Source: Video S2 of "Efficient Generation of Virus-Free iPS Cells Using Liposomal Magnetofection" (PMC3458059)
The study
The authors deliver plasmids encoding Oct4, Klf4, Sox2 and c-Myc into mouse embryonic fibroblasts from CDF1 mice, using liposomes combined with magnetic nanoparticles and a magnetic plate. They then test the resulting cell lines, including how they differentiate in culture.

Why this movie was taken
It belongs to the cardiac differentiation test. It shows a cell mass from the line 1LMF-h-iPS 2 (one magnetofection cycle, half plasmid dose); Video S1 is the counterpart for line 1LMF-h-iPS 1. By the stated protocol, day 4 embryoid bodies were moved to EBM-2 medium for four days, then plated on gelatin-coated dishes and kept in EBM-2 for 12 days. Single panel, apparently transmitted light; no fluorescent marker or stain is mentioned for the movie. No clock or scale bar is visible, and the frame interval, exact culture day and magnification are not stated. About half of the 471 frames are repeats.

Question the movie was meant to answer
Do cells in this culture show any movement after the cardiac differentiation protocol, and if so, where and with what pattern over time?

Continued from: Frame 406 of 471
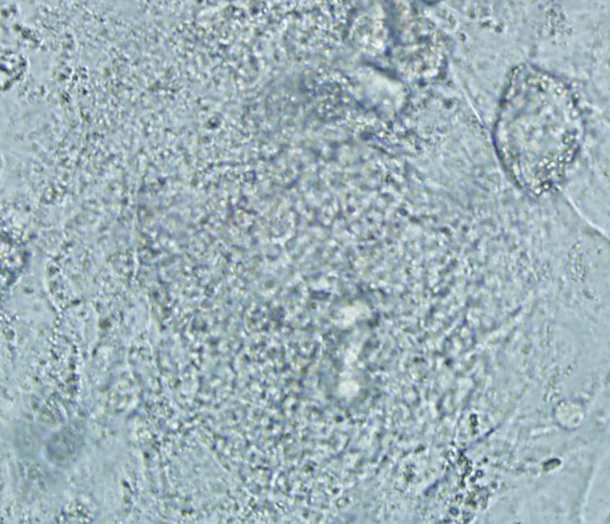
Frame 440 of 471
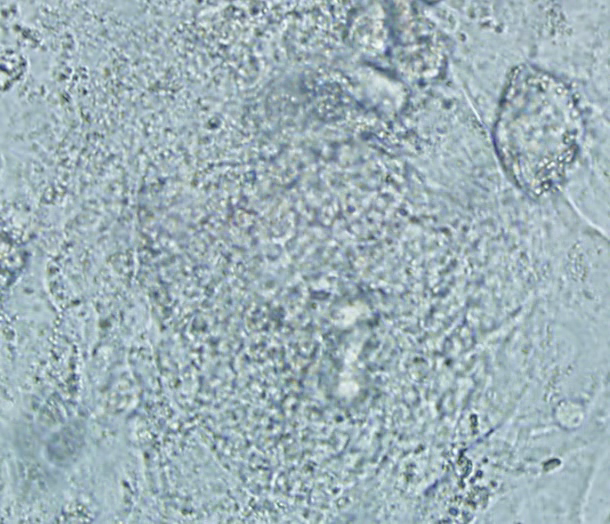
The mass contracts a ninth time, well after the recent pace predicted. The tissue is still relaxed at frame 417. From 418 to 423 the mass is drawn inward, with the granular cluster and its dark process pulled toward it and the large granule-filled body tugged partway; by 425 nine tenths of the pull has reversed, and the rest fades through 440. As at the previous beat, the flank farthest from the granule-filled body recovers first.

This beat follows the eighth by about 72 frames, the longest interval so far and clearly beyond the recent 57 to 60. No beat occurred in between, so the slowing has resumed, unless one attempt to fire failed. The intervals are now about twice as long as the first two, while the size and speed of the recoil have changed little. The change therefore probably lies in the trigger, through slower pacemaker currents or calcium cycling. A failure of excitation to spread fits less well, because the lengthening has been mostly gradual.

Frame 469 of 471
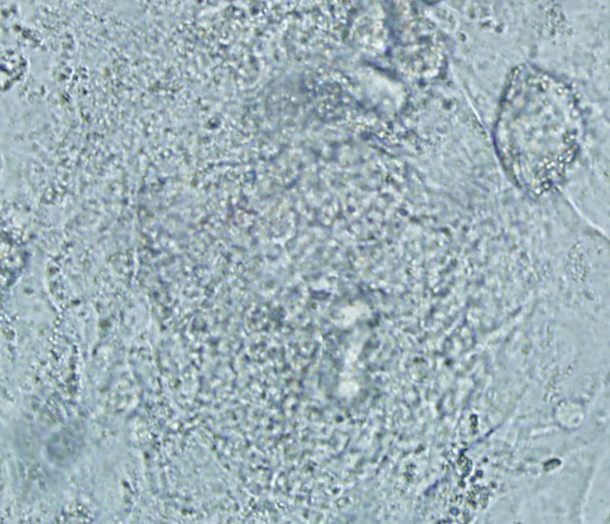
The mass rests through this last interval: the tissue around the clear spaces, the granular cluster and its dark process settle the last few per cent after the ninth beat and then hold their relaxed positions to frame 469. The spread margin is still too, so no second beating group has appeared.

About 48 frames have passed since the ninth contraction, already beyond the first three intervals of 34 to 42 but short of the last four of 57 to 72. The pause therefore shows that the early pace has not returned, without showing whether slowing continues.

Over the whole movie, one broad mass shortened nine times and returned each time to the same rest position, apart from a very small, uniform drift of the whole field. That argues for repeated, probably coupled contraction and against migration. In other stem cell-derived cardiomyocytes, beat intervals also vary (PMC6773847), but motion alone cannot prove these cells are cardiac.

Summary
The outgrowth beats as one broad contractile mass. At each beat tissue on every side moves inward toward a point beside the upper clear space. The granular cluster on the edge is dragged in with its dark process, and even the large granule-filled body is tugged toward the mass, a little under half as far. The centre of the mass is compressed and the thin margin around it slightly stretched, so the contracting cells probably fill most of the mass. Calcium-triggered actomyosin shortening in coupled cells, followed by calcium clearance and elastic recoil, is the probable mechanism, though calcium was not visible.

The mass beat nine times, near frames 11, 49, 83, 125, 173, 230, 290, 348 and 421. Intervals run roughly 38, 34, 42, 48, 57, 60, 58 and 72 frames. The rhythm slows rather than firing at random, and no tenth beat appears by 469.

More than four fifths of each pull is usually gone one or two pictures after the peak. The last few per cent fades over tens of frames and is gone, or nearly so, before the next beat. Cell identity stays unproven.

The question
The movie clearly shows movement: repeated, reversible contraction of the whole thick mass, with passive pulling on the structures attached to it. Convergence from all sides and return to the same rest position argue against drift and migration; the field itself drifts by less than a fifth of one beat's pull over the whole movie. The nine beats give a slow rhythm whose intervals about double. The counterpart line in Video S1 also contracts inward as a mass, with three beats about 37 and 47 frames apart, each lasting two to three times as many frames as those here.

It answers only partly whether this is cardiac differentiation. Cardiomyocytes fit, but no sarcomeres, markers or electrical signals exclude smooth or skeletal muscle-like cells. The picture changes evenly, once every three frames, but the true frame interval is not stated, so neither beat rate nor duration can be given in real time or compared between the two movies.

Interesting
1. The beat slows, with a short plateau before the longest interval. Falling temperature or changing pH during filming, or failing calcium cycling, could delay the trigger. In mouse stem cell-derived cardiomyocytes, spontaneous beating depends on L-type calcium channels and sodium-calcium exchange and is modulated by store release and pacemaker current (PMC6042741), so any of these could be involved. I am confident of the trend in frames, less so in real time; beats do not lengthen in proportion, which argues against simple stretched playback. Timed recording with controlled temperature and gas, plus calcium imaging, would test it.

2. Relaxation has two phases after every beat: fast recoil, then a slow tail that starts at about a twentieth of the pull. The tail could reflect viscoelastic tissue or slow residual calcium removal. Simultaneous calcium imaging and motion tracking would separate them.

3. The mass shortens nearly together but may not let go together. When a picture catches relaxation midway, as at frames 350 and 422, the flank farthest from the granule-filled body has recovered most. That flank may be excited first, or may simply recoil faster. Confidence is moderate, because few pictures catch this phase. Faster filming, with blebbistatin to stop motion while voltage is mapped, would test it; in murine cardiomyocyte cultures blebbistatin leaves mean beat rate unchanged but reduces the spatial complexity of firing (PMC9541716).

4. The granular cluster is rearranged by frame 469 compared with frame 1, though the process remains. It usually changes more across spans that contain a beat than across equally long quiet spans, so repeated tugging may remodel it or loosen dead cells. Part of that difference is incomplete recoil, so the cause remains a guess. Comparing beating with blebbistatin-arrested masses, with viability and adhesion labels, would test it.

